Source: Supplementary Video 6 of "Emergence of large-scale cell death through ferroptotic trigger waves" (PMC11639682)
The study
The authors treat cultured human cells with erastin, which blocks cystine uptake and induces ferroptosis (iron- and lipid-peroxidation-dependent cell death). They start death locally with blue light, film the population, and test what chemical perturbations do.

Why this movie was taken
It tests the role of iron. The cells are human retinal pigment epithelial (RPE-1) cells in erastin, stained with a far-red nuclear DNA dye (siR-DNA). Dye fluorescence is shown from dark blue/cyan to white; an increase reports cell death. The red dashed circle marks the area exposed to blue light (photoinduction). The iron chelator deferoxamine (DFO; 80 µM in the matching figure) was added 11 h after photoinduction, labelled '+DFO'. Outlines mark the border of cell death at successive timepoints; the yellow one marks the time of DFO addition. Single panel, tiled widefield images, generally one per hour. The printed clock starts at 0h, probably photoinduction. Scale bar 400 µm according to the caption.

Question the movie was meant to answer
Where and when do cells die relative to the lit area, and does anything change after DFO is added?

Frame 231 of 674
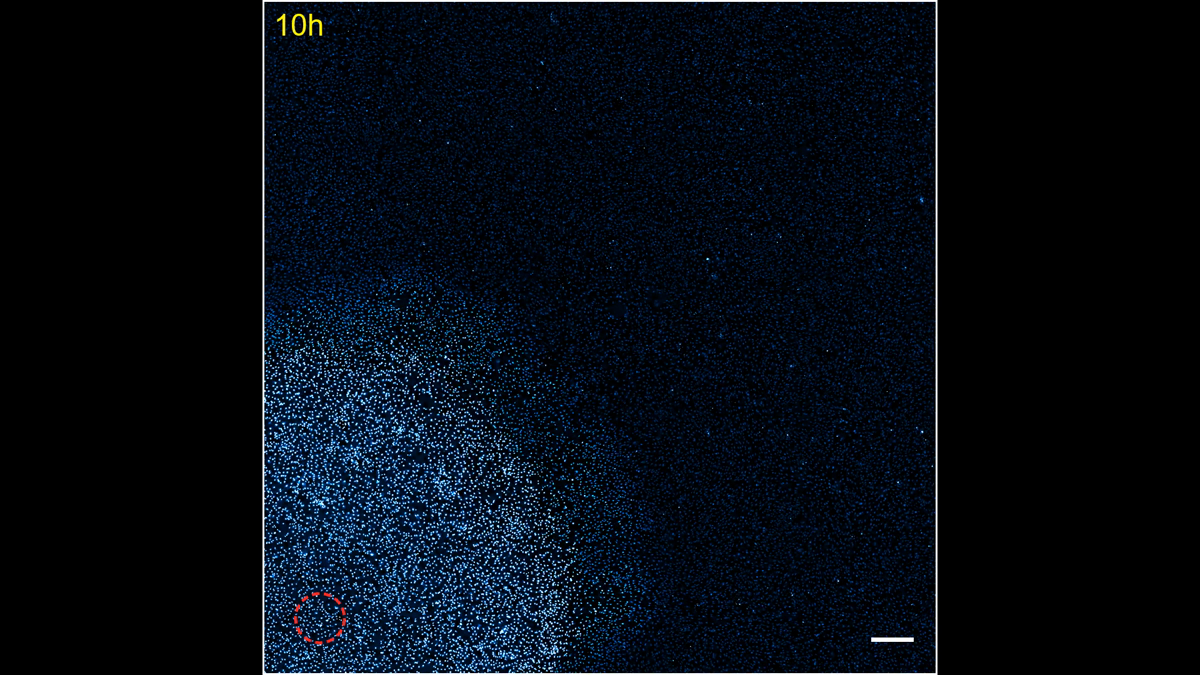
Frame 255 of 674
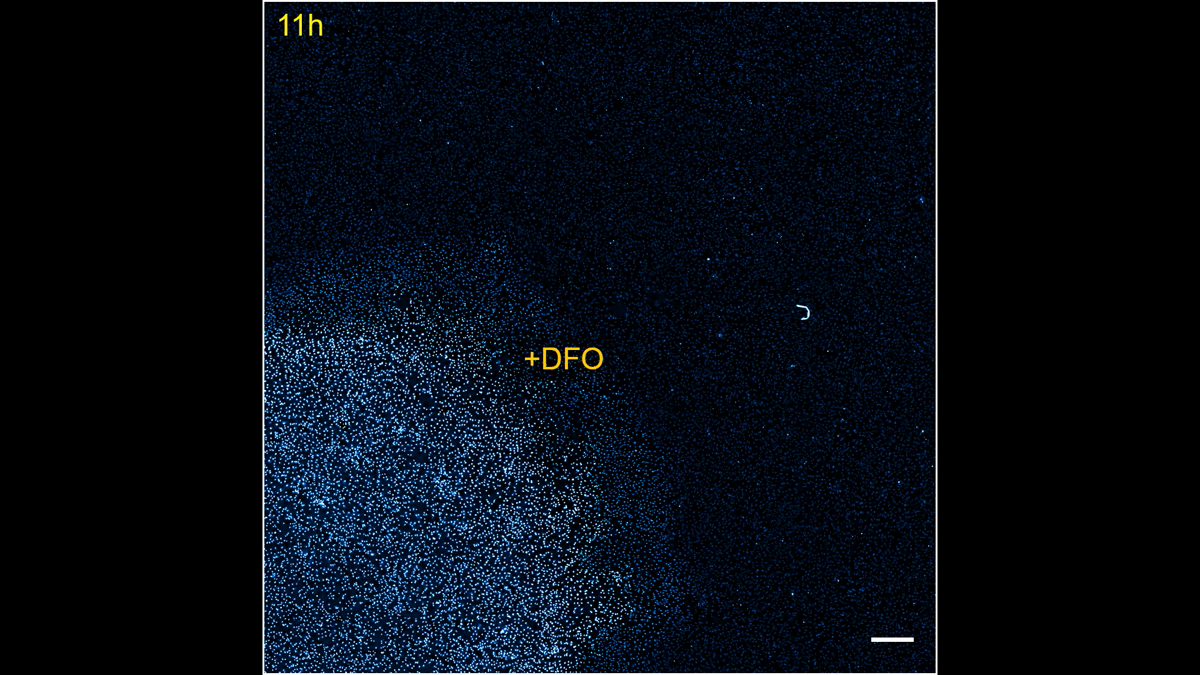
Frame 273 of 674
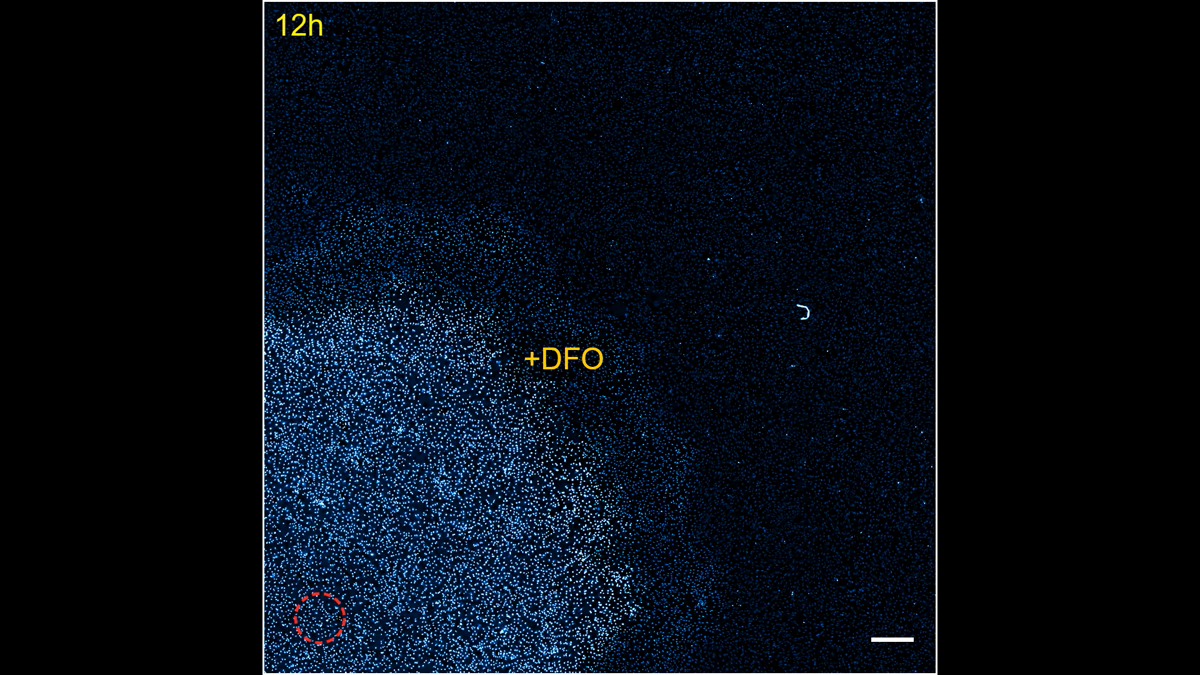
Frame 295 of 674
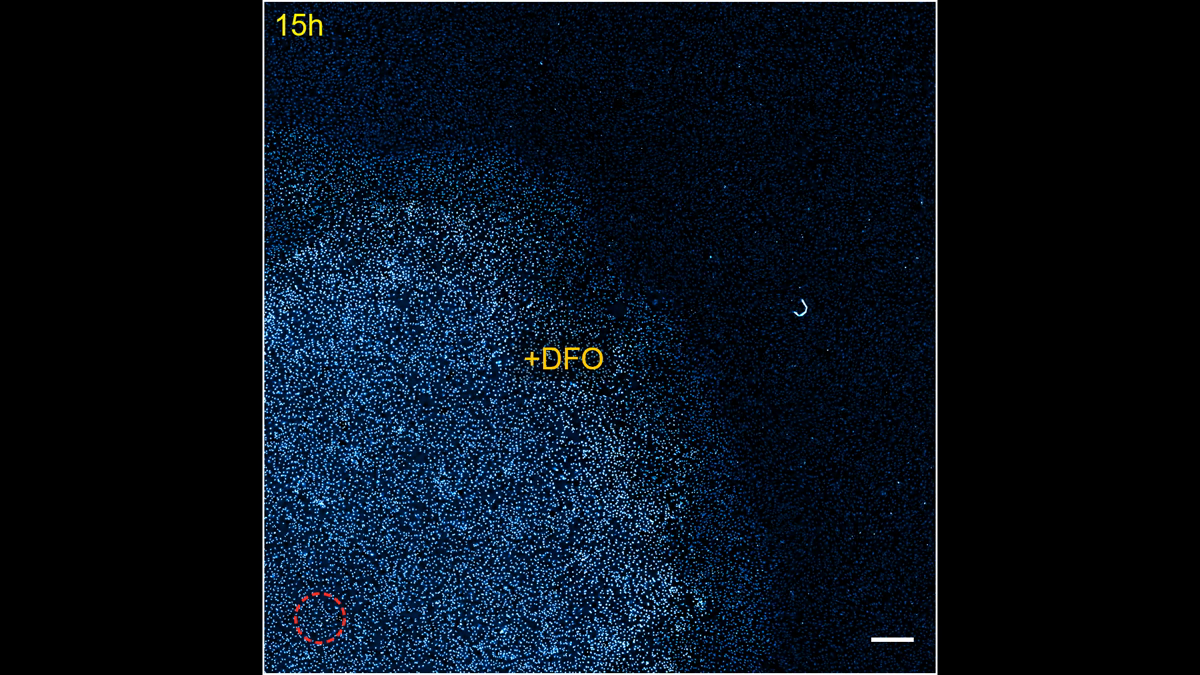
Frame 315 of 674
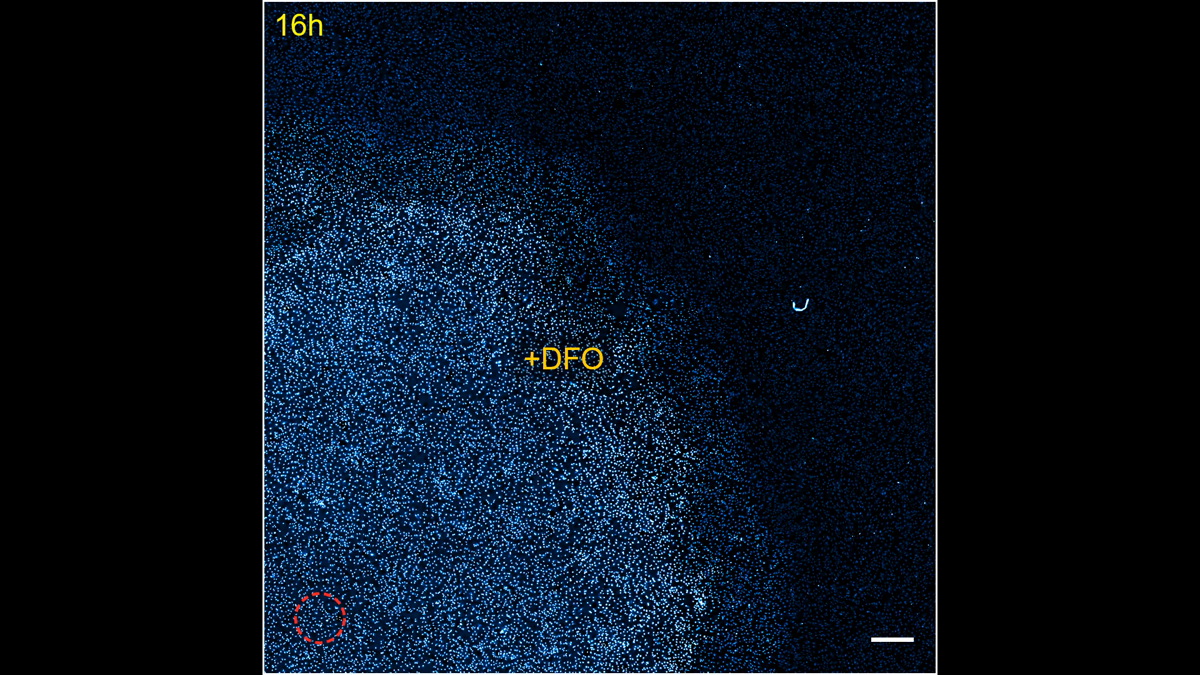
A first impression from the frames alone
The two-step death zone keeps its width while the wave slows to about 40%. Seen: the intermediate band is about 0.7-0.8 mm wide at 10-11 h, widens transiently to 0.8-1.0 mm in some sectors near 15 h, then returns to about 0.7-0.8 mm while the edge moves at 0.12-0.15 instead of about 0.35 mm/h. Dwell in the intermediate state therefore rises from about 2 h to 5-6 h, in near proportion to the slowing. Established: in a simple reaction-diffusion trigger wave, weaker local amplification alone slows the front and also broadens it, roughly as D/speed. Inference: a fixed width argues against my earlier idea that only peroxidation gain fell. It fits a relay with a fixed coupling range and a longer delay per cell (speed = range/delay), or DFO slowing the initial and final steps by the same factor. A 0.7 mm zone spans dozens of cells, so cells far from rupture are already affected.

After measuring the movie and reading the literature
Nuclei brighten more slowly after iron chelator
After an iron-binding drug was added in one filmed culture, a travelling wave of cell death slowed to between a third and a half of its speed while each newly reached nucleus took about three times longer to brighten fully, so the brightening zone became only slightly wider.

Ferroptosis crosses this RPE-1 sheet as a wave, and nuclei brighten in siR-DNA as cells fail. Between the advancing edge and fully bright nuclei lies a band of intermediate nuclei. The first reader said this band keeps its width when deferoxamine (DFO) slows the wave, and inferred a relay with fixed reach.

What is missing comes first. There is one DFO field, no vehicle-addition movie, and no per-cell oxidation or rupture timing. Cause and mechanism are untested.

The core measurement holds. The edge moved at 0.37-0.38 mm/h before DFO, 0.17-0.19 at 13-17 h and 0.12-0.15 at 17-26 h. Band width rose from 0.67 to 0.74-0.78 mm at fixed thresholds, or from 0.77 to 0.89-1.13 mm when normalised locally. "Nearly constant, slightly wider" is fair. The transient near 15 h is not robust, and the band was already widening before drug.

The change lies in time. Tracking nuclei backwards from death (10,922 usable of 21,961), the 15-75% rise took 1.8-2.0 h for onsets at 2-7 h (n=2,159) and 5.0-6.0 h at 15-30 h (n=4,326). In the undrugged movie it stayed at 1.6-1.8 h (n=6,068). Mid-band nuclei are individually intermediate, not a mix of dark and bright neighbours.

Nuclei with onset at 9 and 10 h, before the DFO label at 11 h, took 2.7 h (n=687) and 3.3 h (n=553). This suggests that cells already under way are slowed, by 1.4-1.7 times. Two results weaken it: dim nuclei read low in the 12 h image, and adding iron in Video 7 also lengthened rises in progress by 0.2-0.3 h. Nor did iron clearly shorten the rise, since late tracks are cut off and the local measure shows no change from early values.

Fixed reach does not follow from fixed width. A standard bistable front keeps its width when only the ignition threshold rises (speed x0.38, width x1.00, dwell x2.67). At nearly equal speed, this movie and Video 7 have bands of 0.62 and 0.27 mm, against any universal range. My preferred reading, about 50%, is that iron-dependent oxidation paces both ignition and later progress; two separately slowed steps remain possible.

The paper reports the slowing, and its kymograph shows the dim shoulder (Fig. 3d), but I found no width or rise time under DFO. It plots ROS-band width against erastin, where width falls with speed (Fig. 4f). Elsewhere, DFO blocked contact-dependent spread without altering death levels of triggered cells (PMC11947162). What remains new is the longer nuclear rise, in one movie.

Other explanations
1. Fixed coupling range with longer per-cell delay (first reader). About 12%. For: width nearly constant across DFO. Against: at almost equal speed (0.31 and 0.29 mm/h, 3-6 h) main and V7 widths are 0.62 and 0.27 mm, and widths grow with time without drug. Constant width does not discriminate, since a continuous bistable front also gives it.
2. DFO slows ignition and late execution separately by similar factors. About 20%. Fits all data; not excluded.
3. Addition, dye-loading, focus or display effect. About 12%. For: 12 h dip, small lengthening at iron addition, later-dying nuclei end brighter. Against: lengthening lasts about 20 h and persists at fixed thresholds (1.7 -> 4-6 h). No vehicle movie.
4. All reaction rates scaled down. Under 5%: predicts width x2.7 and dwell x7 at this speed, measured about x1.1-1.5 and x3. Only for a cubic model read out directly; siR-DNA is downstream.
5. Neighbour asynchrony alone. Under 5%: nuclei are individually intermediate and tracks lengthen; spread is somewhat broader after DFO, so it contributes.
6. Fixed downstream dye delay of about 2 h: excluded; band would shrink to about 0.27 mm.

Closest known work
Nearest: PMC11639682 (source, opened): same movie and slowing; plots width against speed for ROS under erastin, where width falls with speed. PMC11947162 (opened): DFO blocks contact-dependent spread without altering death levels of triggered cells; no wave-band or rise-time measure in passages read. PMC8167089 (opened): osmoprotectants delay ferroptotic death but not lipid peroxidation; no wave. PMC7781602 (opened): relay theory, front scale D/v; no ferroptosis. PMC13440254 and PMC13503882, reviews, opened: chelation slows waves; no width or dwell in passages read. Left as new: the roughly threefold longer single-nucleus dye rise after DFO, and the nearly kept band width, in one movie.

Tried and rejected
Mixture test: asynchrony rejected as main cause. Its first version gave no output and was rerun. Contour-distance speeds unreliable after about 20 h because of islands and field edge. V2 fixed-threshold widths unusable, as resting nuclei there exceed the lower threshold; V2 normalised widths also grew at near-constant speed (0.76 -> 0.96 mm), against width being set by speed. V2 onsets after 13 h and V7 onsets after about 17 h are cut off by the record's end and not used. My earlier claim that iron clearly shortened the rise is withdrawn, and so is the wording that already-started nuclei took three times longer. V3 and V9 viewed, not measured.

